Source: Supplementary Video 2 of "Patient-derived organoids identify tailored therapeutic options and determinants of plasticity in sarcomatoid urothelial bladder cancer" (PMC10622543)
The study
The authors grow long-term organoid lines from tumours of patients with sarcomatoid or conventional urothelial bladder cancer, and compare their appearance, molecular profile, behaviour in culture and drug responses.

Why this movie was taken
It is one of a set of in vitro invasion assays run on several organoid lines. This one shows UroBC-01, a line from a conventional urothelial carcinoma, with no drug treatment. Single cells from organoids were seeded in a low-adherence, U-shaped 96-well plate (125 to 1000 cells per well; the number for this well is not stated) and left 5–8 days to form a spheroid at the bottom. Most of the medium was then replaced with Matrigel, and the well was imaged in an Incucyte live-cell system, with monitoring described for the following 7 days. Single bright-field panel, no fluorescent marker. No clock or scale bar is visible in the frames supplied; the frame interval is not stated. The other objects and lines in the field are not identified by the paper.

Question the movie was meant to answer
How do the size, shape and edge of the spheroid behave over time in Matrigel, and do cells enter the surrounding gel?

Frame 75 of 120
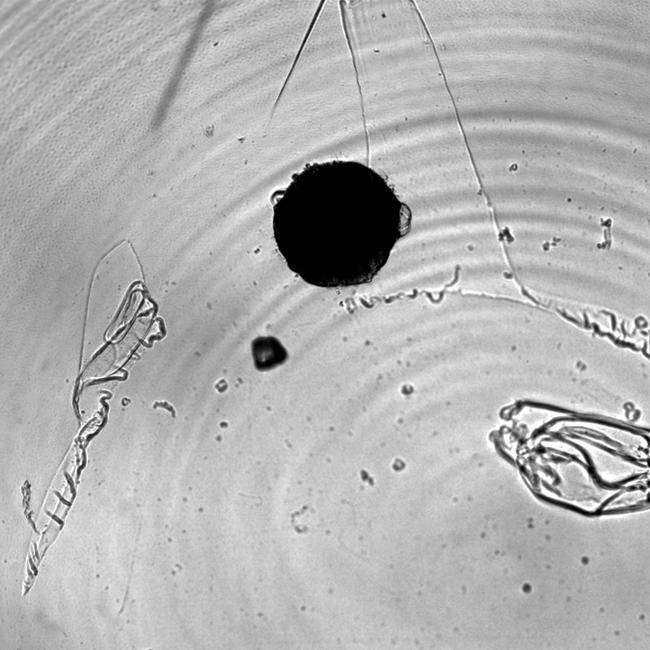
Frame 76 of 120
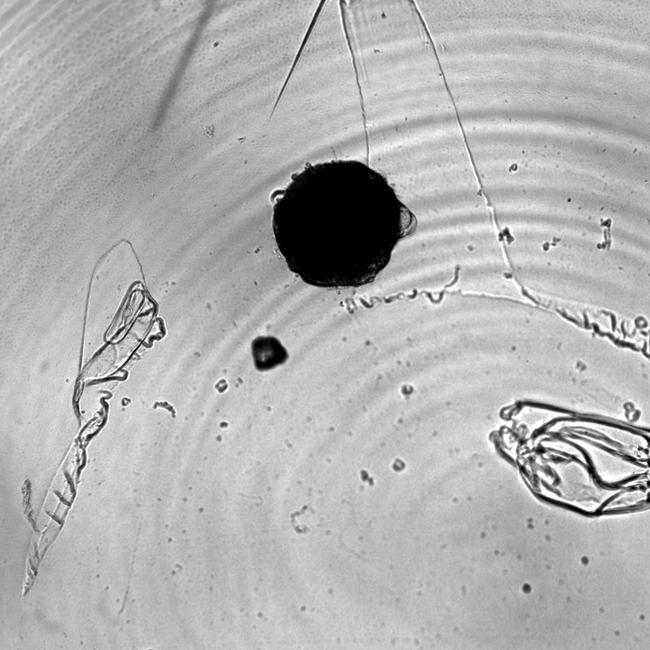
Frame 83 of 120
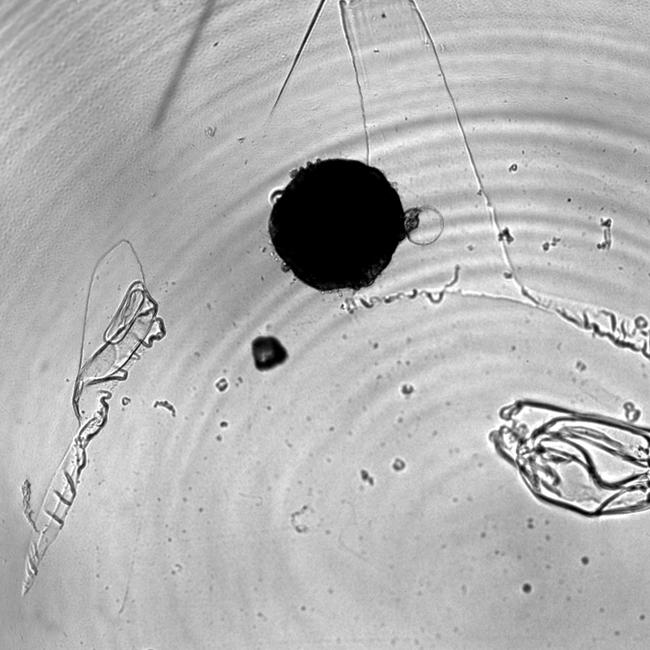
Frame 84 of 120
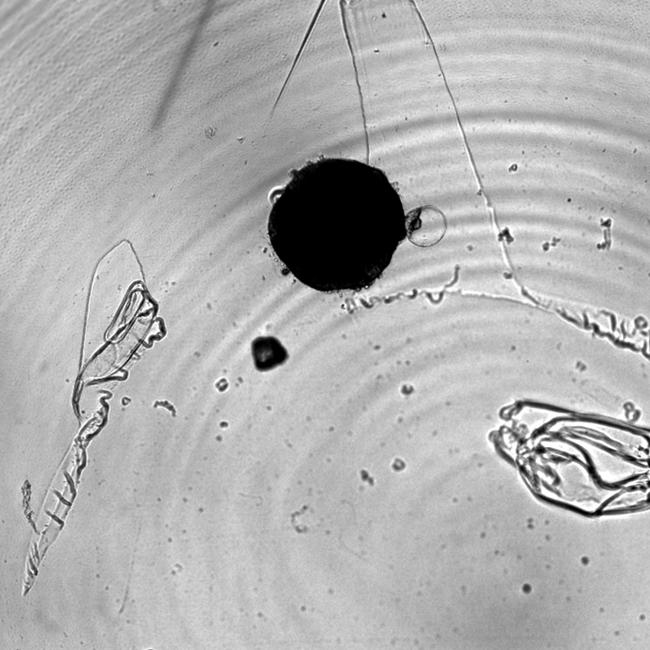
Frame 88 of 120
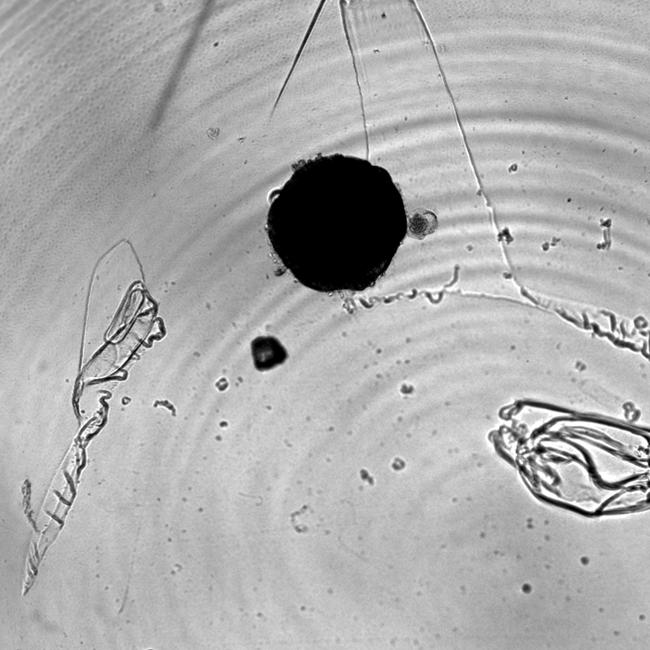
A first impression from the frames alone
Clear blister inflates, gains a dark plug at its base, then collapses in one step to a granular ball. Seen: a dome becomes a thin-walled clear sphere. A dark plug appears at its base by frame 83, is denser in 84-85, and the sphere is gone at 88, leaving a granular clump that rounds up by 92. Established: epithelial cysts can swell through ion-driven water transport and rupture. Inference: a sealed, polarised layer may survive in this carcinoma. The plug comes before the failure, so cells herniating or being extruded into the cavity could weaken the wall. Alternatively, pressurised fluid from a dying core escapes through a weak spot in the rim, making the blister a pressure release and not a lumen.

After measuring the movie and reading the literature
Clear blister inflates on tumour spheroid, then collapses
In one bladder-cancer spheroid, a clear, thin-walled blister swelled from the rim, gathered a grainy clump inside and collapsed between two consecutive frames, leaving a small grainy ball on the rim.

The blister is real, but it is one event in one spheroid, absent from the five other movies. Only two of those, UroBC-16 and UroBC-22, have comparable compact epithelial masses, and no second UroBC-01 well exists to check. No dye, junction, viability or inhibitor test can be run on this bright-field movie, so the mechanism is untested.

What is seen: on the right rim a bulge at about frame 52 becomes a translucent dome by 66-75. At 76-77 a thinner outer wall lifts away beside the inner dome and rounds into a clear sphere. Its radius grows from 13.5 px to about 22-23.5 px at 86-87, about 120 to 200 um across using the scale bar for this well. That is too wide for a single-cell bleb, and the thin faint rim excludes gas. Focus is steady and no frames repeat near the event.

Dark material appears at the base as a streak at 79 and a granular mass by 82, slightly earlier than first reported. By 87 there is a granular body within the sphere and a second peeled membrane. The sphere is near its largest at 86-87 and gone at 88. A granular clump rounds up by 90-92 and persists.

Best reading, about 65%: a fluid pocket with a thin, probably cellular wall swells, collects shed or infolding cells and leaks. Passive release from a dying core remains possible, about 20%. Against draining, the spheroid's area grew no more slowly while the blister filled (1.45 %/frame, against 1.30 before), whereas a 3% loss would have given 1.18, and there was no step at collapse. This test includes a suspicious 2.35% step at frame 84, so it is weak. Growth later slowed to 0.91, unexplained. Other rim sites also push out dark bulbs and one releases debris, which favours general shedding over a special lumen. The paper's stained UroBC-01 organoids look solid, against a standing lumen. The plug precedes collapse once; that is order, not cause.

The passages read do not report the event. Fig 2f's Day 7 thumbnail of this well shows an unlabelled nub at the site; Fig 5 and Supplementary Figs 1-2 add nothing. Inflation and sudden collapse are known in organoids (PMC7903752), as are clear lumens opening in solid carcinoma organoids (PMC11269295) and cystic bladder cancer organoids (PMC9181330). What remains new is the setting and the clump left behind, seen once.

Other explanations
1. Passive pressure release from a dying core through a weak rim spot, lifting a thin sheet or gel film. About 20%. For: several rim sites bulge and one releases debris at f99. Against: no slowing of the silhouette during filling (1.45 %/frame against 1.30 before; injected 3% loss gives 1.18) and no step at collapse. This is weakened by the f84 step, and a silhouette cannot see core volume replaced by growth or medium; not excluded.
2. Deflation by mechanical disturbance, or slow leak rather than rupture: about 10%. The frame interval cannot separate these; remnant stays in place and in focus at f88-92.
3. Single-cell bleb or ballooning dying cell: under 5%. Against: size, and at least 11 frames of growth.
4. Trapped gas bubble: under 3%. Against: faint thin rim, background-level interior, granular remnant.
5. Focus, stage or splice artefact: under 1%. Against: steady sharpness, no duplicates near the event, more than 20 frames of continuous change.

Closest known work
Nearest, PMC7903752 (opened): mouse pancreas and human cholangiocarcinoma organoids; organoids inflate, then suddenly collapse, modelled as osmotic influx to shell rupture, mostly when under 400 um. Same: slow swelling, sudden deflation, size. Differs: whole hollow organoids that re-expand, not one blister on the rim of an opaque spheroid; no plug in the passages read.
PMC11269295 (opened): mouse pancreatic cancer organoids; clear lumens nucleate in solid masses (prevented by ouabain), 5 of 57 'blow up', microlumens grow then deflate, dead cells gather in lumens. Differs: internal lumens, other organ and species.
PMC9181330 (opened): one bladder cancer organoid (BCO#147) tended to be cystic; static.
Abstracts only: PMC10690596 (fluid-filled epithelial domes), PMC12238380 and PMC12807866 (lumen pressure).
Left as new: only the setting (rim of an opaque bladder carcinoma spheroid) and the sequence with an internal clump left behind, seen once. Ten-search limit; eight were run.

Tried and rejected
An unconstrained circle fit locked onto the plug from f83; replaced. A crop of the top rim missed its target (third sheet); redone. The first silhouette test (residuals within about 1.5%) was too coarse; repeated with growth rates and an injected 3% loss, which found no loss but is compromised by the f84 step. Repeats in five other movies: none. Gas, single-cell bleb and imaging artefact rejected. Plug-causes-failure not supported beyond order in time.

